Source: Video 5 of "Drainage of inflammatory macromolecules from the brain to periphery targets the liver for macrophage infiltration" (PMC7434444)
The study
The authors inject bacterial lipopolysaccharide (LPS), an inflammatory stimulus, into the brain tectum of living zebrafish larvae and use live imaging to ask whether organs elsewhere in the body respond.

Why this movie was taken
To follow the injected molecules and the macrophages together across the body of one larva, injected at 4 days post-fertilization. Green: macrophages (mpeg1:GFP reporter). Red: LPS tagged with Alexa 594. Blue: dextran tagged with cascade blue, a co-injected control tracer; red and blue together look magenta. Single panel, 3D view stitched from four 200 µm z-stack tiles (20x objective, 5 µm steps); the outer 60 µm is removed so that deeper tissue is visible. Labels in the first frame mark the brain and outline the liver. One time point every 10 min; the printed clock (h:min:s) runs from 0:00:00 to 22:50:00. Imaging began about 15–20 min after injection by the caption, though the first frame is labelled 10 mpi. Frame axes are in µm, with the long axis marked beyond 2000 µm.

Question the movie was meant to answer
Where are the LPS, the dextran and the macrophages in the body over about a day after the injection, and do their distributions change?

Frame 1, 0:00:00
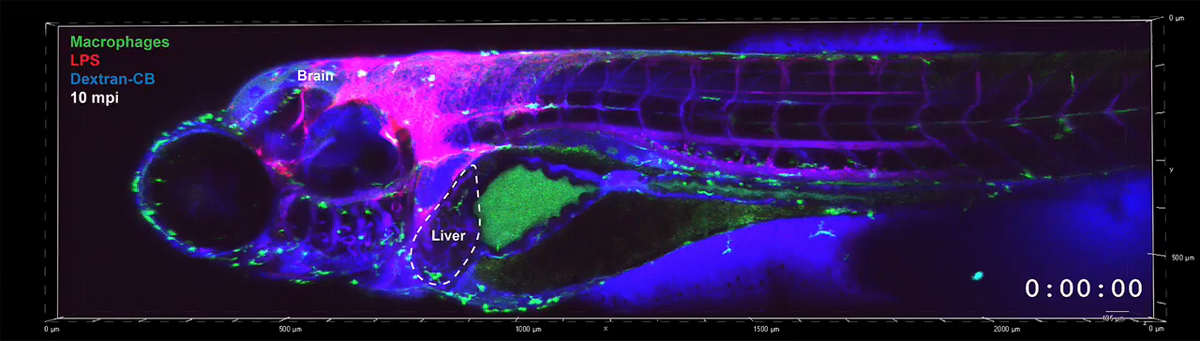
The filmed system is a whole 4-day-old zebrafish larva, whose brain, circulation and peripheral organs are linked by the flow of fluid and blood. Its macrophages, marked by mpeg1:GFP, patrol tissues, engulf foreign material and respond to microbial products. LPS normally alerts such cells through innate immune receptors. Dextran, a co-injected control, shows where fluid carries a tracer that is not bacterial. The experiment asks whether material placed in the tectum stays in the brain or reaches other organs, and whether macrophages there respond.

Within minutes of injection, LPS and dextran are no longer confined to the brain: both fill the hindbrain region densely, and both outline the aorta, while the intersegmental vessels carry more dextran than LPS. A thin straight line of both tracers also runs inside the spinal cord, probably its fluid-filled central canal; in a companion recording of brain-injected LPS, the hindbrain ventricle fills first and the spinal canal follows. The tracers have therefore probably drained from brain fluid into the blood, although a vessel nicked during injection could also have let them in. Dextran dominates some spaces, including tissue just in front of the liver and what are probably the dorsal and ventral fin folds, so the two tracers do not distribute identically.

Macrophages are scattered around the eye, jaw, body surface, gut and trunk, and some overlap tracer in the hindbrain, which may be early uptake. The liver holds only a few branched macrophages and little LPS, giving a baseline. The large uniform signal behind it is probably gut-lumen autofluorescence, not macrophages.

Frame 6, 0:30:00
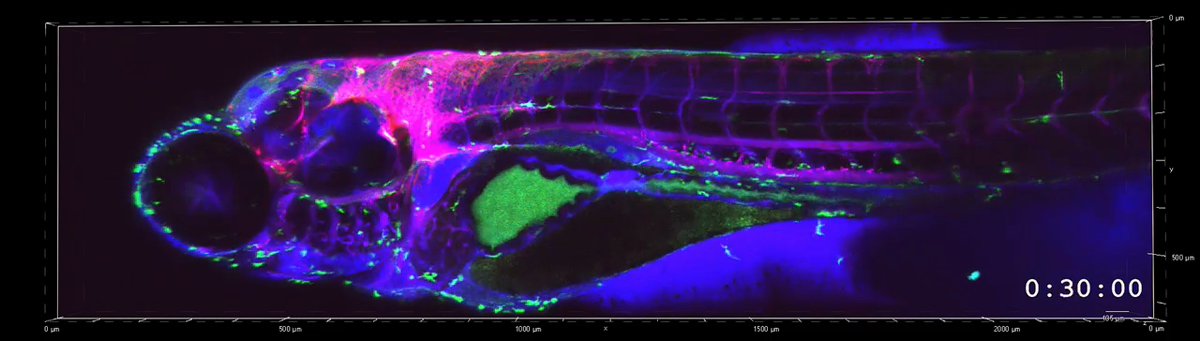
The two tracers are starting to separate in the tissue. Over these 30 minutes, the dorsal tissue just behind the hindbrain loses dextran step by step while LPS remains, so LPS now predominates there as a thin, patchy layer. Dextran is probably diffusing or draining away while LPS, a lipid-bearing molecule, sticks to cell membranes and proteins. A small shift in the depth of tissue sampled could add to this effect. The hindbrain core stays saturated with both tracers, and the trunk vessels remain outlined by both, so the circulation still carries them.

Macrophages are moving locally. In the hindbrain, tracer-overlapping cells change shape and position and now form a short chain, which fits motile cells working in tracer-rich tissue, though overlap in this 3D view does not prove engulfment. Others appear beside the anterior trunk vessels by 10 min. The liver's branched macrophage stays put, with no obvious recruitment around it; any liver response is not yet visible.

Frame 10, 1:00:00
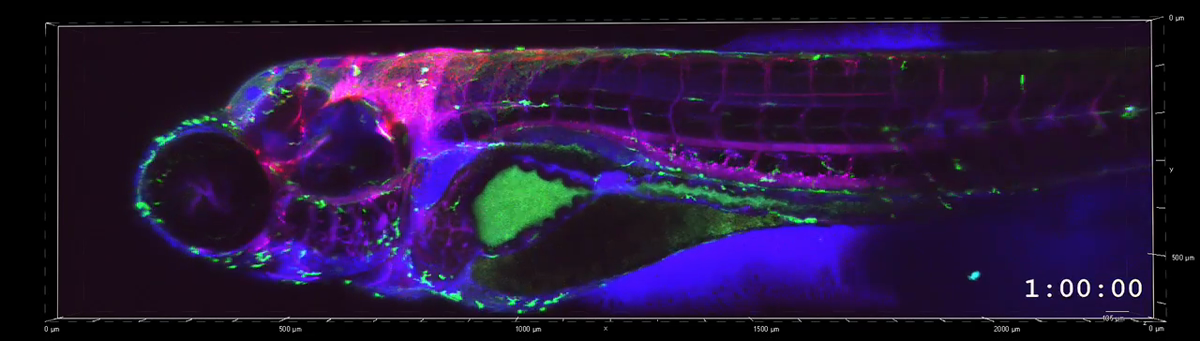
The vessels of the trunk now handle the circulating tracers differently. The dorsal aorta stays smoothly filled, but it has lost about 30% of its early dextran signal while its LPS is essentially unchanged, so dextran is leaving the blood faster. Some of it probably filters into tissue, because the ventral fin fold still holds a high dextran signal that rises slightly over the first hour. The posterior cardinal vein below the aorta gains LPS instead: its ragged upper border is studded with LPS-rich spots, more numerous and continuous than 30 minutes ago, and its LPS signal has roughly doubled in that time. In other zebrafish work, scavenger endothelial cells in the caudal vein use stabilin-2 to pull foreign particles from the blood [PMC9665412], so venous uptake is the likely cause. Here the endothelium is unlabelled, and tracer held by macrophages or in small venous sprouts could look similar.

Branched macrophages between aorta and vein change shape and rearrange, consistent with active surveillance beside tracer-carrying blood. The macrophages in the ventral fin region shorten and then vanish by 1 h; because the trunk also drifts, they may have left the imaged volume rather than been recruited elsewhere.

The hindbrain still holds a dense depot of both tracers with overlapping macrophages, and LPS persists in the dorsal layer behind it. The liver shows no clear macrophage increase.

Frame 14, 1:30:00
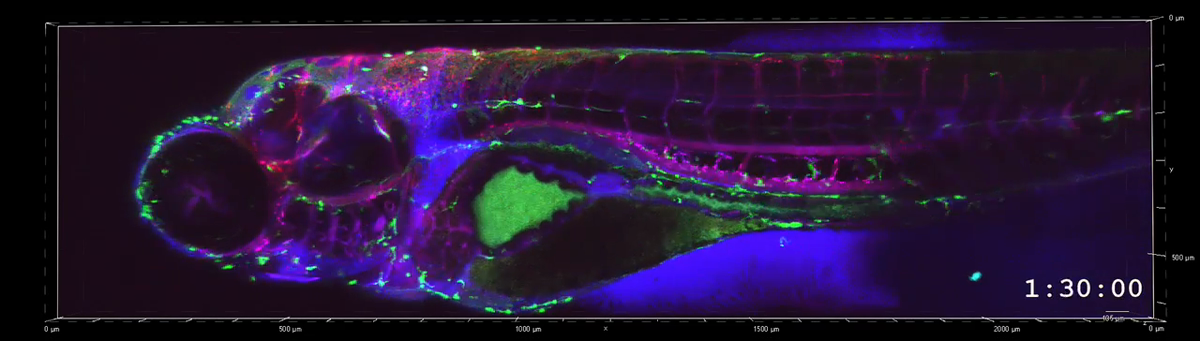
The hindbrain is now clearing its diffuse tracer, and the LPS left behind is turning granular. The dense mixture of LPS and dextran behind the ear thins slightly by 1:10, drops sharply by 1:20 and falls further by 1:30. Diffuse LPS is lost most from the deeper part, leaving mainly dextran there, while LPS-rich specks persist dorsally. Soluble material is probably leaving with brain fluid or into vessels, and the remaining LPS is probably bound to or internalised by cells. The ear's outline barely changes, so drift in depth is unlikely to explain it all.

Which tracer persists depends on the tissue. In the blood dextran is the faster to go: the aorta has lost nearly half of its dextran signal, so the trunk vessels now show relatively more LPS. In the ventral fin fold dextran stays at its plateau meanwhile, as expected if it has leaked from vessels into interstitial fluid that drains slowly. The space in front of the liver also stays dextran-rich.

Macrophages in the depot rearrange; one rounded, tracer-overlapping cell stays nearly in place, consistent with uptake. The posterior cardinal vein remains studded with LPS-rich spots, and the liver shows no clear macrophage increase.

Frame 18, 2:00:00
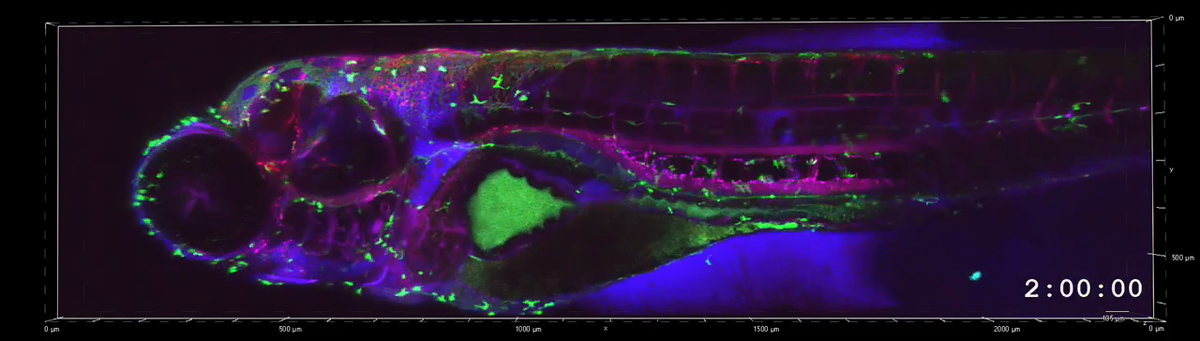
LPS is collecting along more of the axial vessels, while the liver still shows no macrophage response. On their forward stretch, above the front of the gut, scattered LPS-rich spots become brighter and more clustered by 1:50 and persist at 2:00, with little dextran in them. The cardinal vein farther back now carries about five times its starting LPS signal. This is probably uptake by scavenger endothelium or nearby phagocytes, though neither cell type is labelled as the holder here.

Both tracers faintly outline vessels inside the liver, so circulating LPS can reach it, yet its branched macrophage stays in place. Macrophages along the liver's ventral border rearrange without entering it. The dextran-rich space in front of the liver narrows and dims modestly, consistent with drainage.

Branched macrophages appear in the tissue behind the hindbrain, below its granular LPS layer, by 1:50 and spread by 2:00. They may be migrating toward tracer, although a small change in sampled depth could also bring them into view. The aorta keeps fading gradually, its dextran faster than its LPS.

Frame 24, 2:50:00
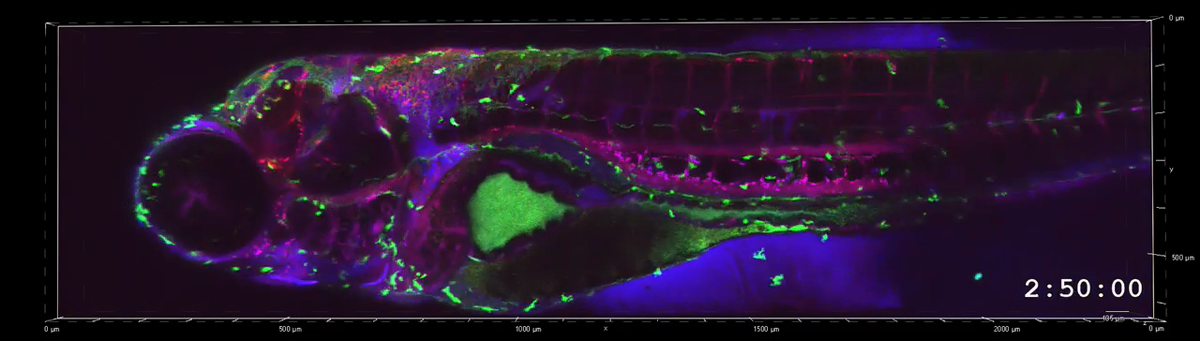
Macrophages are gathering along the front and ventral border of the liver, the first sustained increase near this organ. A few cells there at 2:00 become a denser, nearly continuous chain by 2:40–2:50. They may be following inflammatory cues, LPS at nearby vessels, or a normal patrol route. Most remain at the border, so this is not yet clear infiltration; a companion recording at 3 h after brain LPS likewise shows macrophages around the liver but not in it. A small branched macrophage near the liver's upper edge disappears by 2:10, perhaps by leaving the sampled depth.

The hindbrain continues losing diffuse dextran slowly, while LPS granules persist, supporting retention by cells or matrix. Macrophages shift toward its dorsal surface. Behind the depot, what seems to be one tracer-overlapping macrophage moves ventrally from 2:10 to 2:40 at roughly 3 µm/min, then lies slightly higher. Such cells could carry engulfed tracer, but 10-minute sampling leaves identity uncertain.

The cardinal vein stays studded with LPS, while macrophages above it rearrange. The aorta has now lost about 70% of its early dextran but only about a third of its peak LPS, so LPS is staying in the blood, or on the vessel wall, longer than dextran.

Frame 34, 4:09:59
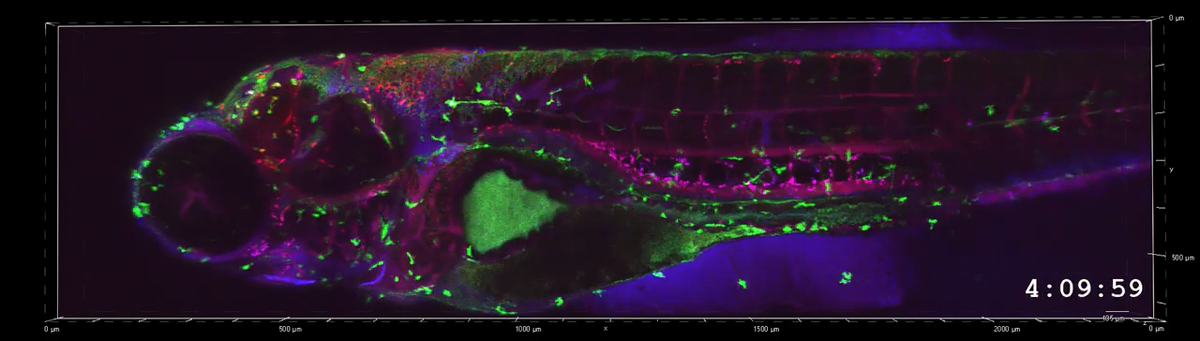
Macrophages are redistributing along the route between the hindbrain and the viscera, but they are not yet accumulating in the liver. Behind the hindbrain, cells multiply in view by 3:00–3:10, and a few appear lower down by 3:40. They form a loose column by 3:50 and reach the upper edge of the dextran-rich space in front of the liver by 4:10. This fits ventral migration, though 10-minute sampling cannot prove these are the same cells. Others align into a long, extended chain, probably along a nerve, vessel or muscle boundary.

At the front of the liver, two macrophages become a crescent by 3:10 that then holds position, while the chain along the ventral border thins. The increase reported at 2:50 was therefore transient there. The dextran beside the liver dims gradually, consistent with drainage.

In the brain in front of the ear, several macrophages now overlap LPS, strengthening the case for uptake. Between aorta and cardinal vein, tracer-rich spots containing LPS become more discrete, with macrophages among them, so phagocytes may share retention with endothelium.

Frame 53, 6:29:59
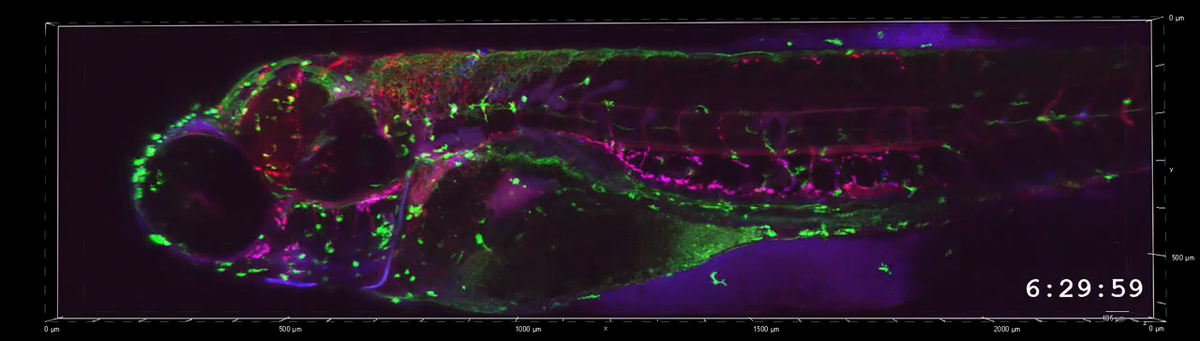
Macrophages are now building up along the front and upper borders of the liver. The crescent there grows into a thicker cluster from 5:10 onward, and a chain along the upper edge fills in from about 4:50, next to tissue that keeps LPS and dextran; about three times as many cells line that edge by 6 h as at 4 h. The tissue above it, behind the hindbrain, also holds more macrophages, which fits a ventral stream toward the viscera without proving it. A few cells lie inside the liver and gut region by 5:50, so early infiltration is possible. However, the cleithrum, a shoulder bone, comes into view over the same period, so the body has probably shifted and different depths are being sampled.

Tracers in the liver's vessels fade steadily from about 4:20 to 6:00, yet the aorta keeps nearly all its LPS over the same time. Loss from the blood therefore does not explain the liver's fading, and the depth shift is the likelier cause. Bright spots containing LPS persist along the cardinal vein, though they begin to weaken after about 5:40.

The presumed gut-lumen signal fades stepwise and is gone by 5:50, leaving a diffuse patch of both tracers. The gut may have emptied and tracer entered it, but the depth shift could contribute. Macrophages overlapping LPS remain in the brain.

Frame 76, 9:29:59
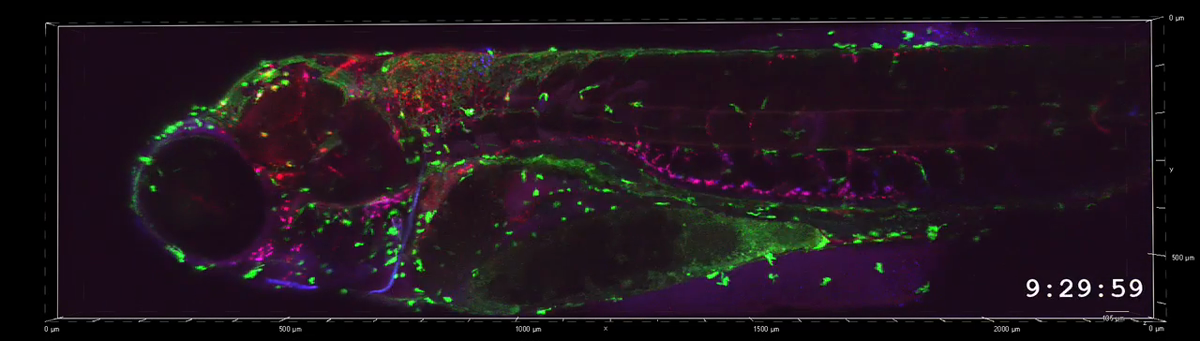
Macrophages are now more numerous in and around the liver, but they are unevenly placed. Many line up just behind the cleithrum, at the liver's front, by 8:00–9:00, and by 9:30 a second set is scattered behind the liver, over the front of the gut; fewer lie in the liver's interior. Because this builds over several time points, it is probably recruitment, driven by retained LPS or by inflammatory signals. The trunk also drifts tailward by tens of micrometres, so sampling depth may exaggerate it. The cells here have become compact and rounded, unlike the branched cells in the fin, which may reflect tight tissue spaces or a change of state.

The aorta loses its LPS during this interval, falling to less than half of its 6:30 level, while LPS-rich spots weaken more slowly along the cardinal vein and granules persist in the hindbrain. This supports declining free tracer with cellular retention, although a depth shift in the trunk may contribute. The diffuse patch of both tracers beside the gut brightens to about 7:20 and then fades.

Redistribution is not liver-specific. Macrophages between the aorta and cardinal vein become much sparser, while others gather in the dorsal fin fold from about 7:00 and in the ventral fin fold from 8:30. Brain macrophages still overlap LPS, but now mostly near the dorsal surface. The tapering granular structure above the ventral fin is more likely yolk than gut, so its signal should not be counted as macrophages.

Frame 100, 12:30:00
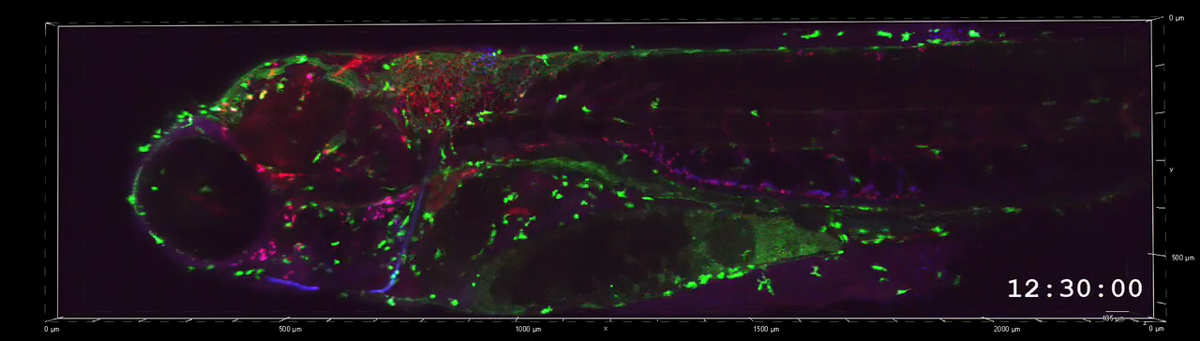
Macrophage numbers in the liver and front-gut region reach a plateau over these three hours, about twice those at 4 h. The cleithrum stays nearly in place while individual cells rearrange, so drift alone is a poor explanation. The plateau suggests that arrival has slowed or is balanced by departure. Most of the gain lies behind the outlined liver, over the front of the gut, so it is visceral recruitment more surely than liver infiltration. Cells along the liver's upper border and behind the hindbrain are thinning, as if the stream that passed there is ending.

The cardinal vein keeps losing its LPS signal faster than its dextran signal. Since 9:30 its LPS has dropped by nearly half and its dextran by little more than a tenth, so by 12:30 much of the vein shows mainly dextran with LPS specks. LPS granules in the hindbrain stay bright, and an LPS band on the brain's dorsal surface brightens, both arguing against uniform bleaching. Venous cells may be processing or releasing LPS while retaining dextran, which lysosomes digest poorly, though a trunk depth shift could contribute.

In the ventral fin fold, branched macrophages keep changing shape and position, consistent with active patrol, and several times more cells are there than at 8 h. The dorsal fin fold also fills. More cells line the lower yolk border by 12:30, while the cluster at the yolk's tapered end loosens. Several brain macrophages still overlap LPS.

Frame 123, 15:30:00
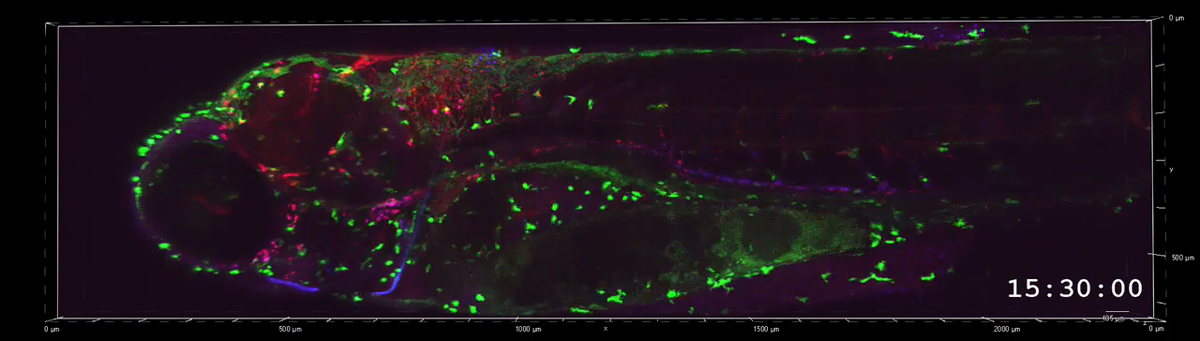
Macrophages in the liver and front-gut region are becoming fewer after their plateau. Counts fall by roughly a quarter from 12:30 to 15:30, and cells within the liver's original outline return close to their early number, so the response there looks transient rather than a lasting residence; a change in sampled depth could add to the loss. Those that remain, mostly over the front of the gut below its upper lining, keep the compact, rounded form already seen at 9:30, which does not by itself show activation. An LPS-rich patch among them fades, consistent with local processing or loss from the sampled depth.

The cardinal vein continues shifting toward dextran-dominated signal. Its ragged, LPS-spotted outline becomes a thinner, smoother line by about 14:00, with only a few LPS specks left. This extends the selective LPS decline, although the yolk tip drifts tailward and a depth change could contribute.

The hindbrain keeps LPS granules, and several macrophages there overlap LPS, so tracer persists where it was most concentrated. The LPS band on the brain's dorsal surface brightens to about 14:00 and then holds; meningeal lymphatic endothelial cells, known to take up injected tracers [PMC5457137], are a candidate, but no marker shows them. Along the lower yolk border, macrophages repeatedly cluster and rearrange, while branched cells remain numerous and motile in the ventral and dorsal fin folds.

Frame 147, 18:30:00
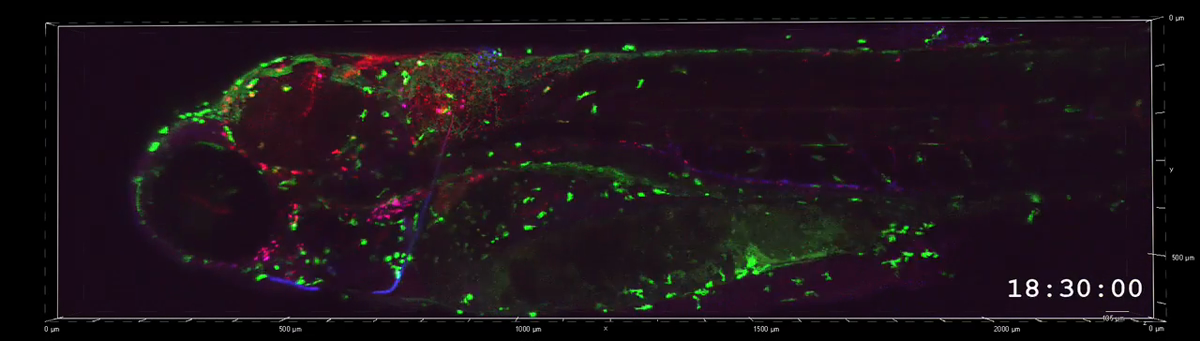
Macrophages still occupy the front-gut region behind the liver, but they no longer look like a stable resident group. The compact cells below its upper lining keep rearranging, and by 18:30 they are smaller and somewhat sparser. Within the liver's original outline, numbers are now no higher than in the first hours. Cells are probably dispersing or leaving, so inflammatory recruitment may be easing. The cleithrum's thin upper part also comes into view, however, so a more superficial plane could hide deeper cells. The dorsal fin gathering thins over the same hours, so the decline is not confined to the viscera.

At the cleithrum's lower bend, a loose chain of macrophages condenses into a cluster. Along the lower yolk border, cells alternately clump and separate, and from about 17:00 one bright group persists and enlarges just inside the wall, suggesting local aggregation.

In the forward brain, macrophages overlapping LPS become more obvious around 16:30–17:00, then fewer by 18:30, consistent with movement through tracer-rich tissue or depth loss. Hindbrain LPS granules persist. The cardinal vein stays dextran-dominated with the same few LPS spots at its front, so its selective LPS loss has largely levelled off.

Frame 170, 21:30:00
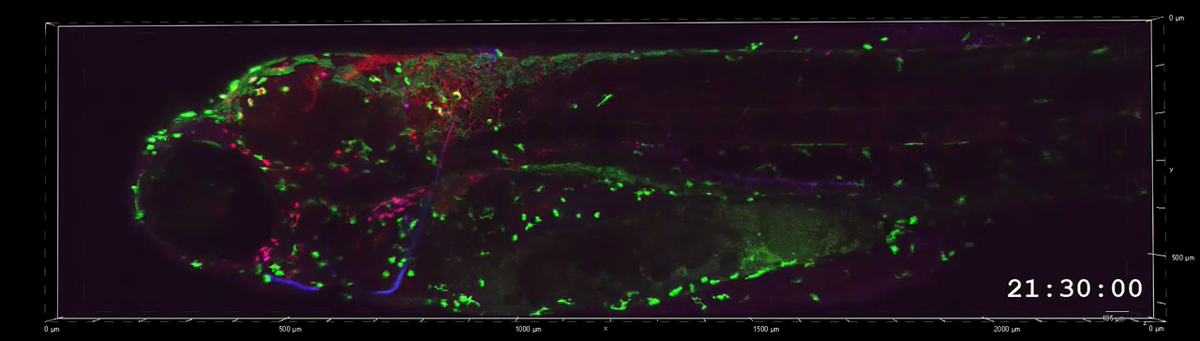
The macrophage group at the lower yolk border was a temporary gathering. It is densest around 19:00, resolves into separate cells by 20:00–20:30, and by 21:30 lies as a thin row against the wall. Cells just ahead of it go from long and branched to compact and single-file. They are probably patrolling along the border, with local cues briefly holding them together, rather than building a lasting inflammatory focus.

Compact macrophages over the front of the gut, behind the liver, keep rearranging through 21:30 and stay at about the number seen at 18:30, so the earlier decline has stopped. This fits a smaller mobile population that persists in the viscera, though the sampled depth still limits counting.

In the brain, macrophages overlapping LPS become more obvious near the forward dorsal surface from about 20:00, and others remain among the hindbrain's LPS granules. Phagocytes therefore probably still hold or collect tracer there. The cardinal vein keeps a slowly fading dextran signal and few LPS spots, supporting the plateau in its LPS.

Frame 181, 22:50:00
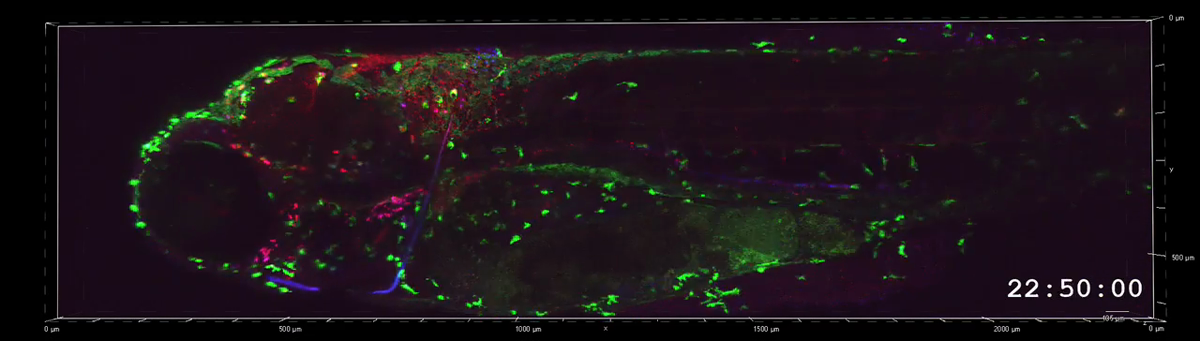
Macrophages remain mobile to the end of the recording, and those along the lower yolk border regroup again. The row at the wall breaks up from about 22:00, while cells just below it, in the ventral fin fold, extend branches and by 22:50 crowd into an interlaced group. Some may have crossed from the wall, but 10-minute sampling cannot trace them. This supports local patrol with brief gatherings rather than a fixed inflammatory focus.

Behind the liver, macrophages persist over the gut as scattered cells, with fewer lined up below its upper lining, while the liver's original outline holds no more cells than at the start. A small group forms at the cleithrum's lower bend by 22:10 and stays. Macrophages also thicken along the front of the eye and head, although a depth shift could contribute.

LPS granules persist in the hindbrain, both tracers remain as a compact patch below the ear and in the jaw, and the cardinal vein stays dextran-dominated. Over the day, tracer therefore reached the body and was retained selectively, while macrophages rose and fell in the viscera and fin folds. Without a dextran-only larva, this movie cannot show that LPS caused it.

